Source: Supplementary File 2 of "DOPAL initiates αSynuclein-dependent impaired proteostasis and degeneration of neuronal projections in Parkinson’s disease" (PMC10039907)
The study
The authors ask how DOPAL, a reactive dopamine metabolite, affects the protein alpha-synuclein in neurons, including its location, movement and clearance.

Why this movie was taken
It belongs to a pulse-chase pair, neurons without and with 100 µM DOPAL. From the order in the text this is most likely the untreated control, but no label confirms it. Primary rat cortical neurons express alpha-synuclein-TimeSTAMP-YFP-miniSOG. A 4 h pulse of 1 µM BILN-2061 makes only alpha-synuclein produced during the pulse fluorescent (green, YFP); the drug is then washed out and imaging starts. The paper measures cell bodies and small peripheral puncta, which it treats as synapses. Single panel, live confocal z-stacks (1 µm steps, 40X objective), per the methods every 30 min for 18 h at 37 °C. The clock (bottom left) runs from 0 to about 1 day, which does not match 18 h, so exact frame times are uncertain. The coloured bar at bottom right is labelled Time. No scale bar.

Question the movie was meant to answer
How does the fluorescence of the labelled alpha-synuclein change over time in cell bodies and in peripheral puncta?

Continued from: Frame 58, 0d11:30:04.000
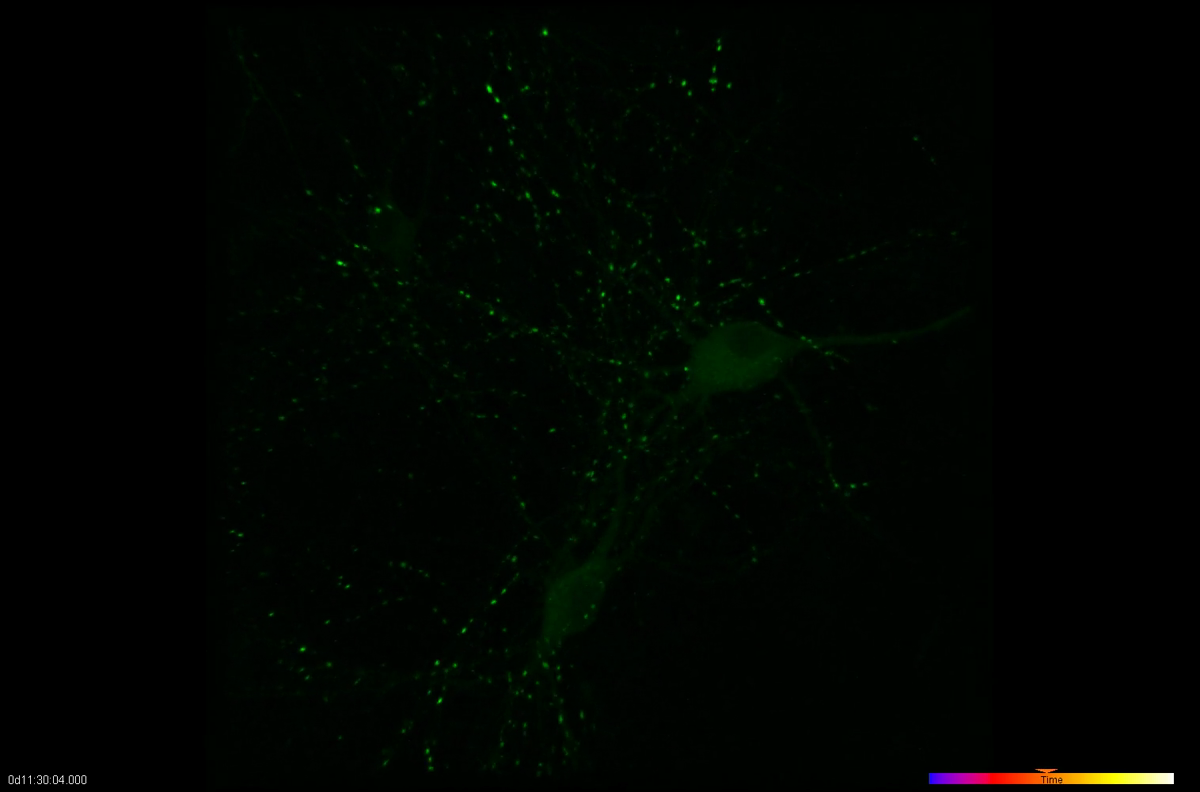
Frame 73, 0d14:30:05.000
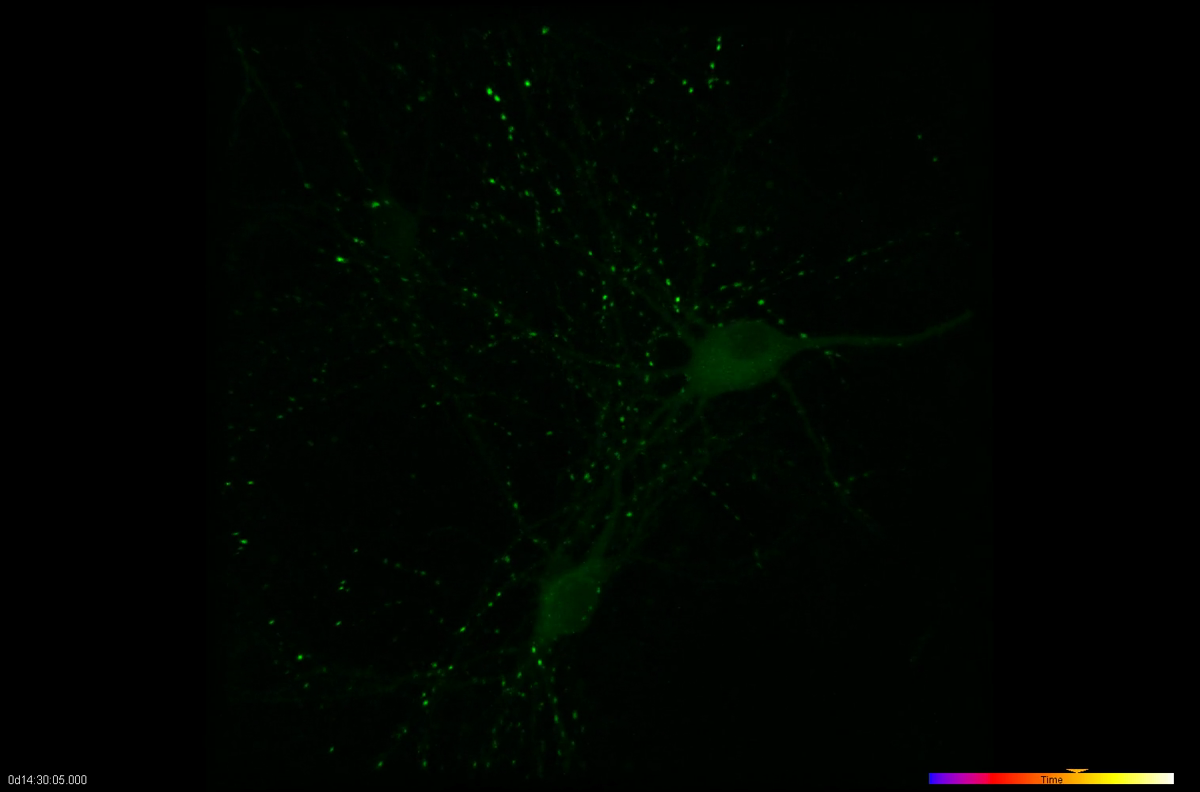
The two larger neurons now gain signal in their cytoplasm and thick processes, and the bouton-like pool stops shrinking overall. The largest soma rises by about a quarter over successive half-hour steps, and the lowest, at its minimum until now, begins a slower rise. The tapering process of the largest cell and the dendrite-like branches between the two cells become traceable too. A second neuron joining, with its branches, makes a change confined to one cell too narrow an explanation.

Newly made copies that escape TimeSTAMP cleavage could accumulate at different rates in different cells, which would also fit the upper left soma staying flat. Slow focal drift or rising autofluorescence remains possible; neither is tested here. Return of old protein from axons is less favoured, because summed puncta brightness is almost unchanged while the somata gain. The largest nucleus stays dark, so the added signal is mainly cytoplasmic.

The brightest of the three puncta near the tip of the largest neuron's descending process dims by roughly 40%, though that process stays visible, which argues for local loss there. Many rows and the dots along the lowest soma's edge persist.

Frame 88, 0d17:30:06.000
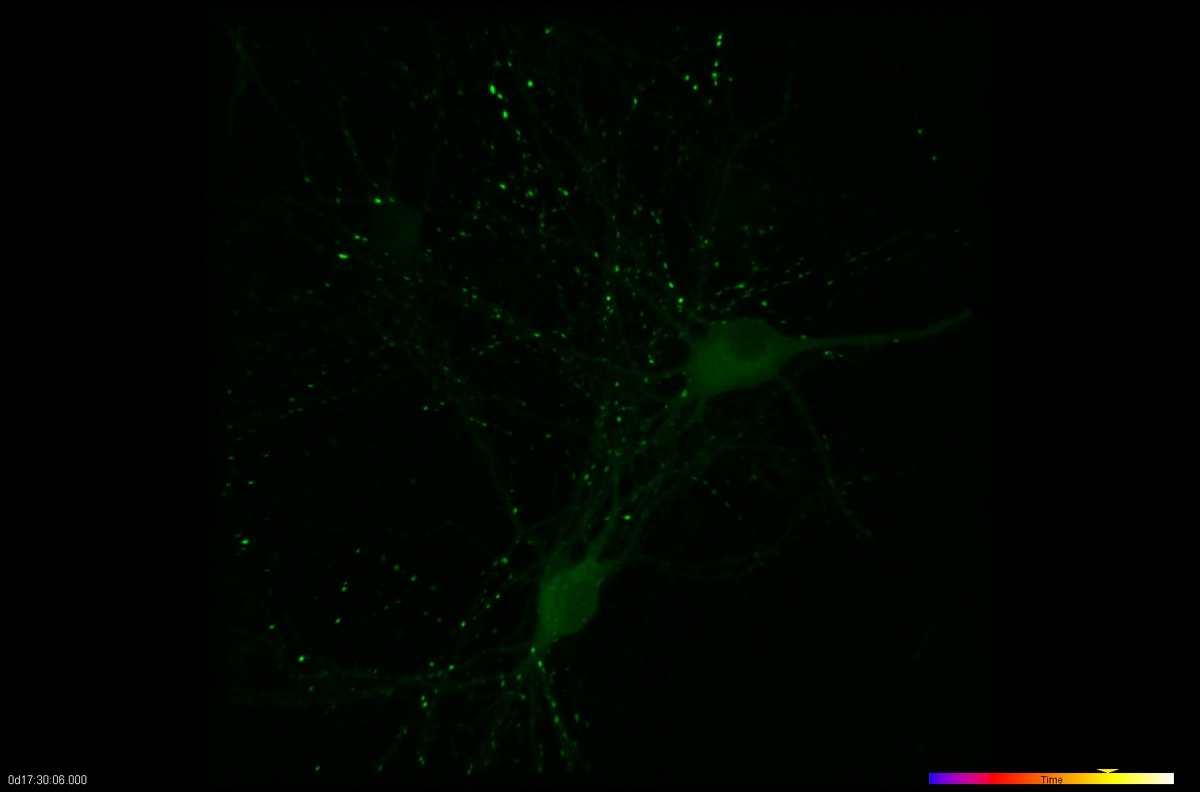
The lowest neuron now takes over as the main gainer of diffuse signal, while the largest neuron's rise slows and most bouton-like puncta hold. The lowest soma brightens by about half over successive half-hour steps, and its branches toward its neighbour, basal processes and a fine sideways process become clear. The largest soma adds only a few percent. The upper left soma and thin processes at the upper edge become marginally clearer.

Neurons rising on different schedules are easier to explain by cell-specific supply, such as fluorescent copies that escape TimeSTAMP cleavage, than by a single shift of the focal plane, although local drift or rising autofluorescence could contribute. Return of old protein from axons is possible but untraceable, and the puncta do not fall as the somata gain. Late intensity therefore cannot be read simply as surviving pulse-labelled alpha-synuclein.

Puncta near the largest soma persist or look slightly brighter, and the sparse sites at the far left mostly keep their places and signal. Most anchored sites thus retain or exchange labelled protein, with local differences. The trio near the tip of the largest neuron's descending process fades further. The largest nucleus stays dark, so the signal remains mainly cytoplasmic.

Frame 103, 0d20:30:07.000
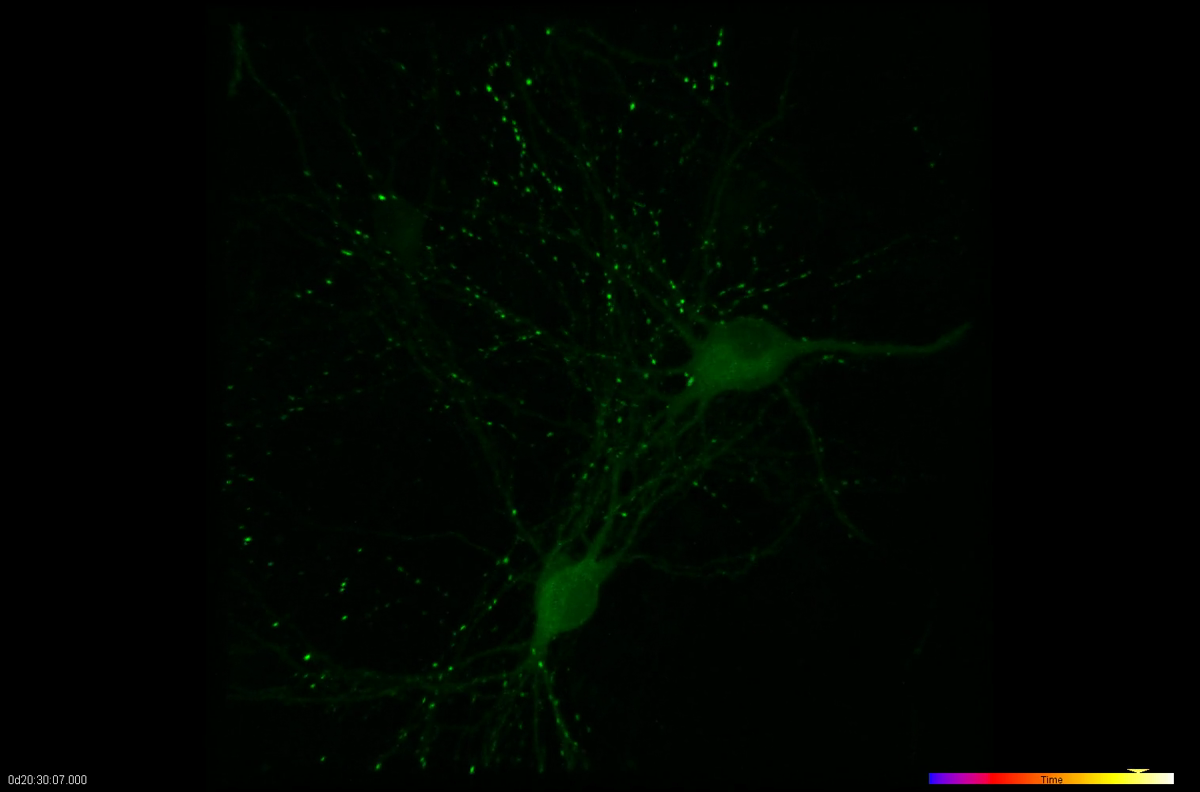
The two larger neurons keep gaining diffuse signal, and the rise now spans cells and compartments. Their somata brighten by about a quarter over successive steps, the branches between them sharpen, and the lowest neuron's basal processes and the thin shafts at the upper edge also become clearer. Many puncta hold or brighten too, so emptying of boutons back into somata is not a sufficient explanation. Fluorescent copies escaping TimeSTAMP cleavage could fill soma, dendrites and axons together, but better focus or rising autofluorescence remains possible.

Near the upper edge, one of two bright puncta fades while a longer chain of smaller ones emerges along the same path. Labelled protein or vesicles may be spreading among boutons of one axon. A spot at the largest soma's edge brightens and elongates, perhaps a contact or an internal vesicle cluster.

The largest nucleus stays dark, which fits fusion protein held in the cytoplasm but does not exclude cytoplasmic autofluorescence.

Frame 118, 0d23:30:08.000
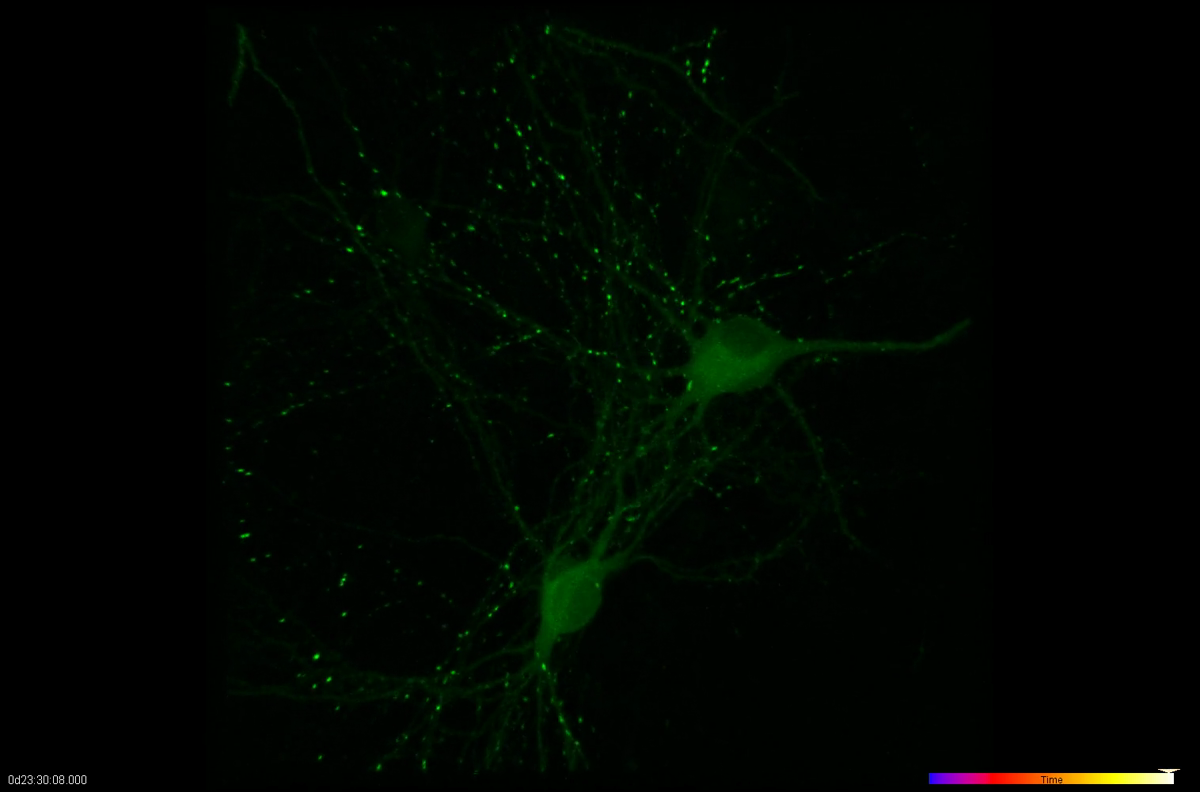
The neurons continue to regain diffuse signal, now most clearly in dendrite-like processes far from the two larger somata. Those at the upper edge, which had nearly vanished, re-emerge step by step, as does the diagonal bundle toward the lowest neuron, whose soma also brightens. The upper left soma stays faint among these clearer processes, so the gain is not uniform. Fluorescent copies escaping TimeSTAMP cleavage at cell-specific rates could explain this, but so could a focal shift, and nothing here separates them.

Most bouton-like rows persist. Along the upper-edge chain, the uppermost bright spots fade while smaller ones remain below, consistent with local redistribution or loss, or with focus.

Over the whole chase, the somata lost signal early and quickly, while anchored puncta faded later and less evenly, consistent with vesicle binding slowing loss at boutons. The later somatic rise means final intensity is a poor measure of surviving pulse-labelled alpha-synuclein. What DOPAL changes can be judged only against the paired movie.

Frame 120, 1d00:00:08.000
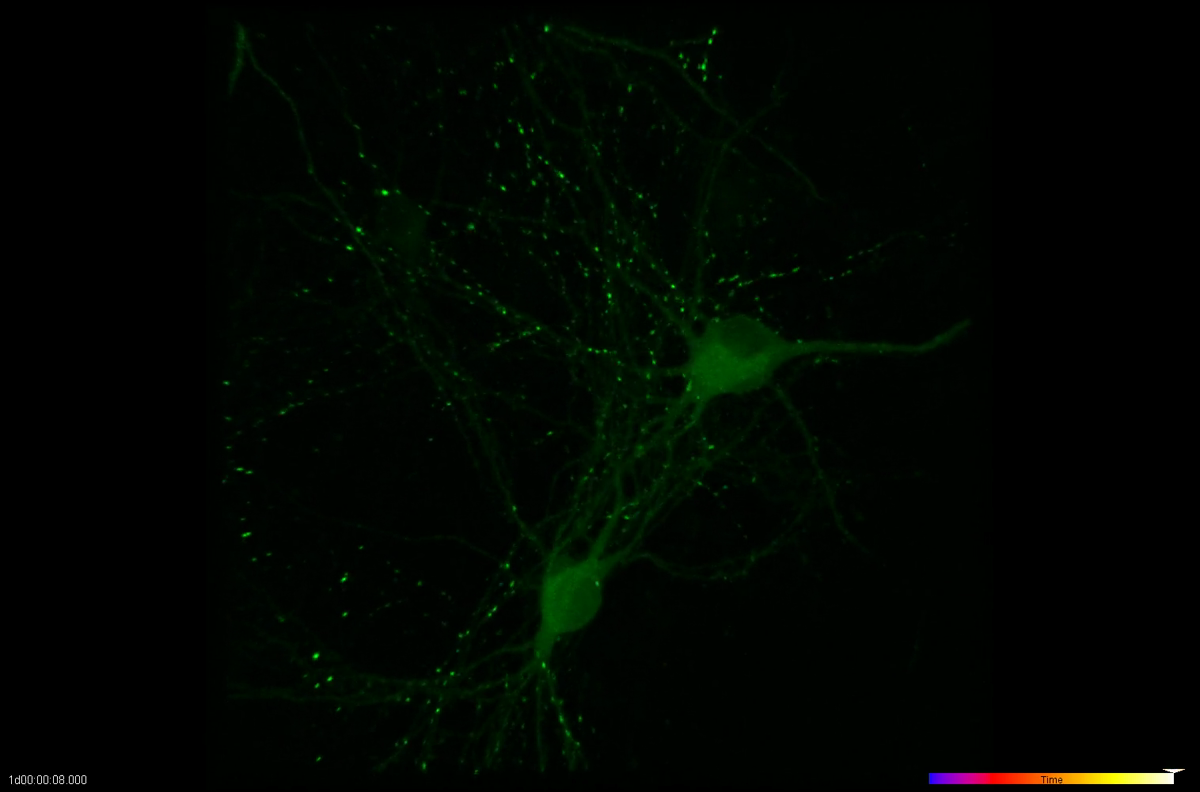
The neurons show no new phase in this last half hour. The two larger somata and the branches between them hold their diffuse signal, so the late regain has at least paused. Some thin shafts, including the diagonal bundle toward the lowest neuron, look marginally fainter, a change too small to separate from focus.

Most bouton-like rows keep their order, including the chain above the largest soma, which fits anchored sites whose alpha-synuclein may still be exchanging. The spot at that soma's edge weakens, so its earlier brightening was probably not steady accumulation at a contact or in an internal vesicle cluster. The upper-edge chain stays in place with only small differences among its puncta, adding no clear support for continued redistribution along that axon.

The movie thus ends with both pools still fluorescent. How much of either is original pulse-labelled protein remains unresolved, especially in the somata after their late rise.

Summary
Cortical neurons make alpha-synuclein in the soma and distribute it through their neurites; in other work, vesicle binding concentrates it at boutons. TimeSTAMP with a BILN-2061 pulse marks one cohort, which after washout should only move or be degraded. At clock 0 h, labelled protein filled three somata and thick processes and already marked rows of bouton-like puncta. By 2.5 h, the somata had lost about 40 to 50% of their signal and the lowest neuron's perinuclear granules were barely distinguishable, while the summed puncta signal had risen by about a third. Export to boutons probably contributed, but the gain at puncta is only a small part of the diffuse signal lost in this field, so degradation, export beyond the field or bleaching must account for most of it. By 8.5 h, the somata were near their minimum and the puncta had faded below their starting level, yet their rows persisted, as expected of anchored sites whose molecules exchange. Puncta levelled off from about 11.5 h. The largest neuron regained diffuse signal from about 9.5 h and the lowest from about 12 h, ending near 85% and 60% of their starting signal; the upper left soma stayed faint. Incomplete tag cleavage is a leading explanation, with autofluorescence or focus possible. The movie holds 49 distinct time points half an hour apart, so its 24 h clock is self-consistent even though the methods state 18 h.

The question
The movie answers partly. Somatic fluorescence falls at a steady 20 to 30% per hour for about 5 h, reaches a low of about a fifth to under a third of its start near 8 to 10 h, then partly recovers in two of three cells. Peripheral puncta behave differently: they brighten mainly between 0.5 and 1.5 h, hold until about 4.5 h, fade from then to about 11.5 h, then level off and recover slightly by 24 h. The early divergence between compartments is clear, and bleaching alone cannot make puncta brighter. The shares of export, degradation and bleaching are not separated, and the late rise obscures survival of the original cohort. One unlabelled condition cannot show what DOPAL does.

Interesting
1. Two neurons regain diffuse signal late, on different schedules, while a third stays faint. Cell-specific escape from TimeSTAMP cleavage could cause this. Confidence is moderate: puncta stay equally compact, which argues against simple defocus, and the brightest neuron in the study's Supplementary File 3 also dips and then partly recovers, but autofluorescence is untested. Test with a no-pulse control, cycloheximide during the chase, and a spectrally separate cell fill.

2. The lowest neuron's perinuclear granules fade within about 2.5 h. They may be a secretory or endolysosomal pool rather than stable aggregates. I am moderately sure they fade, but unsure of their identity. Test with Golgi and LAMP1 markers, lysosome inhibition, and electron microscopy using miniSOG.

3. Neighbouring puncta have different fates: near the upper edge, a bright pair slowly fades between about 18 and 24 h as a chain of smaller puncta appears along the same path, while other rows persist. Boutons may differ in alpha-synuclein binding or share vesicles along an axon. Confidence is low to moderate, because focus changes could mimic this. Test with a synaptic vesicle marker, FRAP at single puncta, and faster imaging.

